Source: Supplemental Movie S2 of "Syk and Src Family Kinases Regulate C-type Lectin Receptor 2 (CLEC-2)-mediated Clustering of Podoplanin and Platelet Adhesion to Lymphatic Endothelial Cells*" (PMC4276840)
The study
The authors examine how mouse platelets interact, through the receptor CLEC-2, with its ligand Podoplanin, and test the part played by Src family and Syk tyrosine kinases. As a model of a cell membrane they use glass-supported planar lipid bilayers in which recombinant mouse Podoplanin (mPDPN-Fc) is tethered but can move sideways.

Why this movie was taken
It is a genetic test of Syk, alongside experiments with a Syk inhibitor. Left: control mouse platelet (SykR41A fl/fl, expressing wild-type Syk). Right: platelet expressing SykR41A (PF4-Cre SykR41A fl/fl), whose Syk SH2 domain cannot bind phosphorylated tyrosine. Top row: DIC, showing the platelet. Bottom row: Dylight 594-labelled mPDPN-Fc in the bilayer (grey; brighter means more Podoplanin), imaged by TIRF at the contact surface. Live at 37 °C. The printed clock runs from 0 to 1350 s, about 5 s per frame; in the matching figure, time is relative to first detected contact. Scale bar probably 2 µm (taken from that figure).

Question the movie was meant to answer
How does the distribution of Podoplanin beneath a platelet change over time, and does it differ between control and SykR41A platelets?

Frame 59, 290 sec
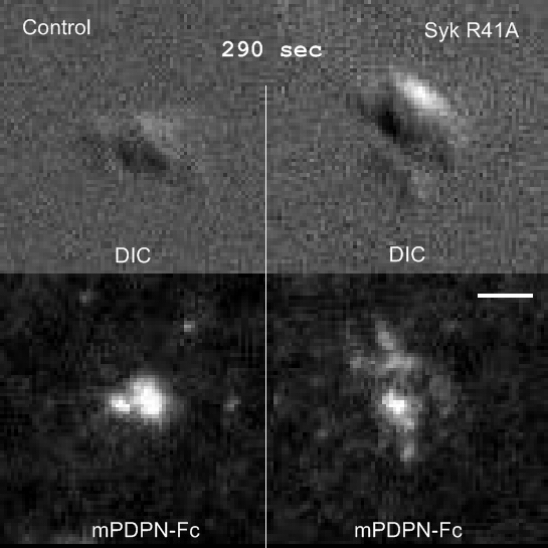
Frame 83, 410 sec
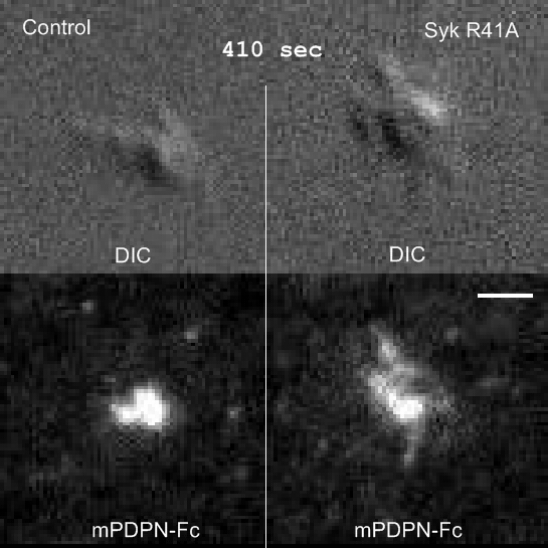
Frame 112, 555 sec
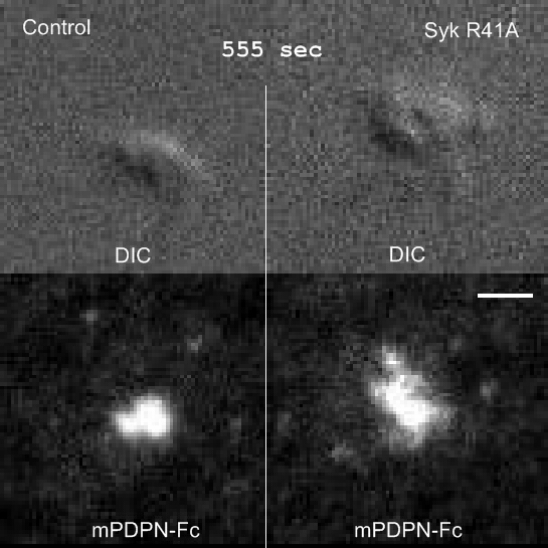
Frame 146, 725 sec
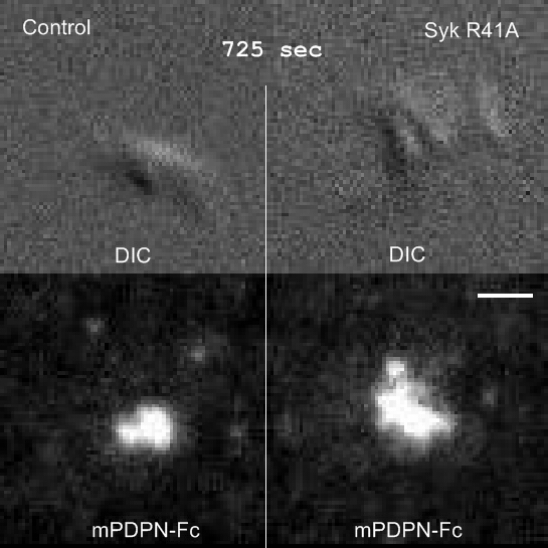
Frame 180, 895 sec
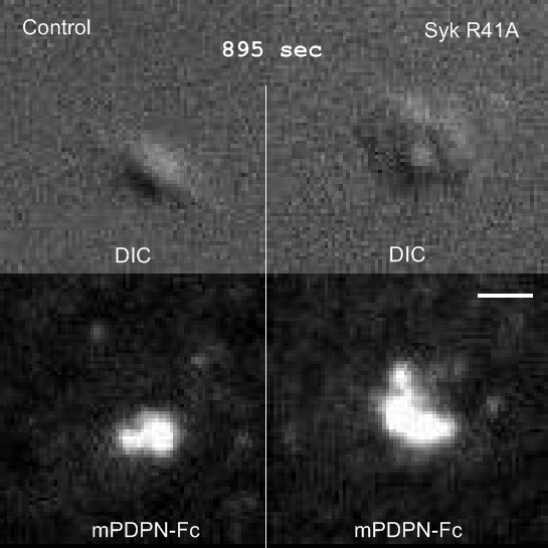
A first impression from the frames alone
A small outlying DIC feature precedes a ligand cluster that is then gathered in: possible probe, capture and retract. Seen: at about 500-540 s a small, separate low-relief feature lies beside the R41A body in DIC. Near the same place in the TIRF panel, to within roughly 0.7 µm, a faint Podoplanin cluster is visible by 555 s. It is closer to the patch at 575 s, and is gone at 615 s when that side of the patch has filled. The notes describe the cluster but not the earlier DIC feature. Inference: a thin process may touch down, CLEC-2 on its tip may capture ligand, and retraction may carry the complex inward, even with Syk unable to dock on phosphotyrosine. If so, transport by retracting processes is a Syk-docking-independent route for central gathering. A chance DIC fluctuation or a second cluster could look similar.

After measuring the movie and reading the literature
Mutant platelet draws in two resting ligand specks
In one platelet whose Syk cannot dock on phosphotyrosine, two of seven Podoplanin specks that were in the artificial membrane before it attached were later drawn about 1-2 µm into its main patch, each as a thin process reached toward them; what pulls them was not tested.

What is missing comes first. Nothing here labels actin or the receptor in the mutant, and the DIC and TIRF panels cannot be registered exactly, so that a process grips and pulls ligand remains an inference. The event itself can be seen, in one platelet.

The first reader proposed that the SykR41A platelet probes with a thin process, catches Podoplanin and carries it home. The cluster does travel, but it did not appear after the DIC feature. It is a faint speck present from frame 1, before this platelet's own Podoplanin signal, and until frame 110 (545 s) it moved only with the stage: +31,+10 pixels by frame 103 against +32,+7 for the bilayer. From frame 98 a low-relief process grows on that side of the cell. Darkness at its tip site peaks at nine null SD at frame 108, level with the speck horizontally but 0.76 µm below it. Two to three frames later the speck leaves, travels 2.1 µm in 55 s at 35-40 nm/s and joins the patch, and its old site empties.

Of seven specks present before contact, a second also rested, until frame 56, then moved roughly 1 µm into the patch as a process reached toward it; that distance and timing are by eye. So 2 of 7 were drawn in, 2 kept some site signal to the end, and 3 vanished with no movement followed.

Several measurements go against the pulling account. The DIC edge does not shorten smoothly: it reads x 336, 338, 325, 335, 348 over frames 110-118, and dark pieces return later. The speck was brightening before the process appeared and the moving spot was brighter still, so new ligand or patch glare contributes. In Movie S1 no speck could be followed inward with certainty, and most dim specks in its inhibitor panel simply fade.

Process capture is still the best account, at about 60%; inward flow beneath a thin edge is the main rival at 25%, and a new cluster replacing a lost speck is about 12%.

The paper, including Fig. 5, reports centripetal clusters and shows that gathering is delayed but still happens in SykR41A platelets. PMC5668372 shows platelet filopodia pulling stationary fibrin inward. What remains new is a description: two resting Podoplanin specks drawn in by one mutant platelet. It does not show a separate Syk-docking-independent transport route, and says nothing yet about R41A platelets as a group.

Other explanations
(a) Inward flow under a thin spread edge carries the speck, with no retracting process: about 25%. For: the DIC edge does not shorten cleanly, steady speed, faint halo beside the speck from f104. Against: a narrow, localised DIC band before departure.
(b) The speck bleached, detached or faded while a new cluster formed beside it and moved: about 12%. For: 3 of 7 specks and nearly all dim S1 inhibitor-panel specks lose signal without visible movement, and the moving spot is brighter. Against: the speck was brightest just before leaving and the kymograph is continuous. Speck plus newly recruited ligand is a possible mixture.
(c) Debris carrying ligand: about 3%.
(d) Drift or noise: under 1% for the movement, about 5% for the DIC feature.

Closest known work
PMC4276840 (source, opened): same system, same centripetal gathering, delayed in SykR41A. PMC5668372 (opened, passages): platelet filopodia extend, attach and pull; a stationary fibrin fibre moves toward the body once the filopodium contracts. Same act, different ligand and substrate. What is left as new: the description of 2 resting Podoplanin specks in a fluid bilayer drawn in by one SykR41A platelet. Abstract openings only, not opened: PMC4990172 (platelet adhesion to Podoplanin under flow), PMC2912367 (T-cell centripetal actin flow on supported membranes).

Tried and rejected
Cluster arising after the DIC feature: rejected, tracked back to f1. Fading in place: disfavoured by the kymograph. Drift: rejected by registration. DIC kymographs on the cluster path: did not give a clean retraction line at any of three offsets. S1 as an actin-labelled repeat: inconclusive. Speck census as a null: mixed. In the S1 control panel 7 of 13 measurable specks still read 6 or more at f200, but most drop by f240; in the S1 inhibitor panel nearly all fade, so spontaneous loss is not excluded as a general process.

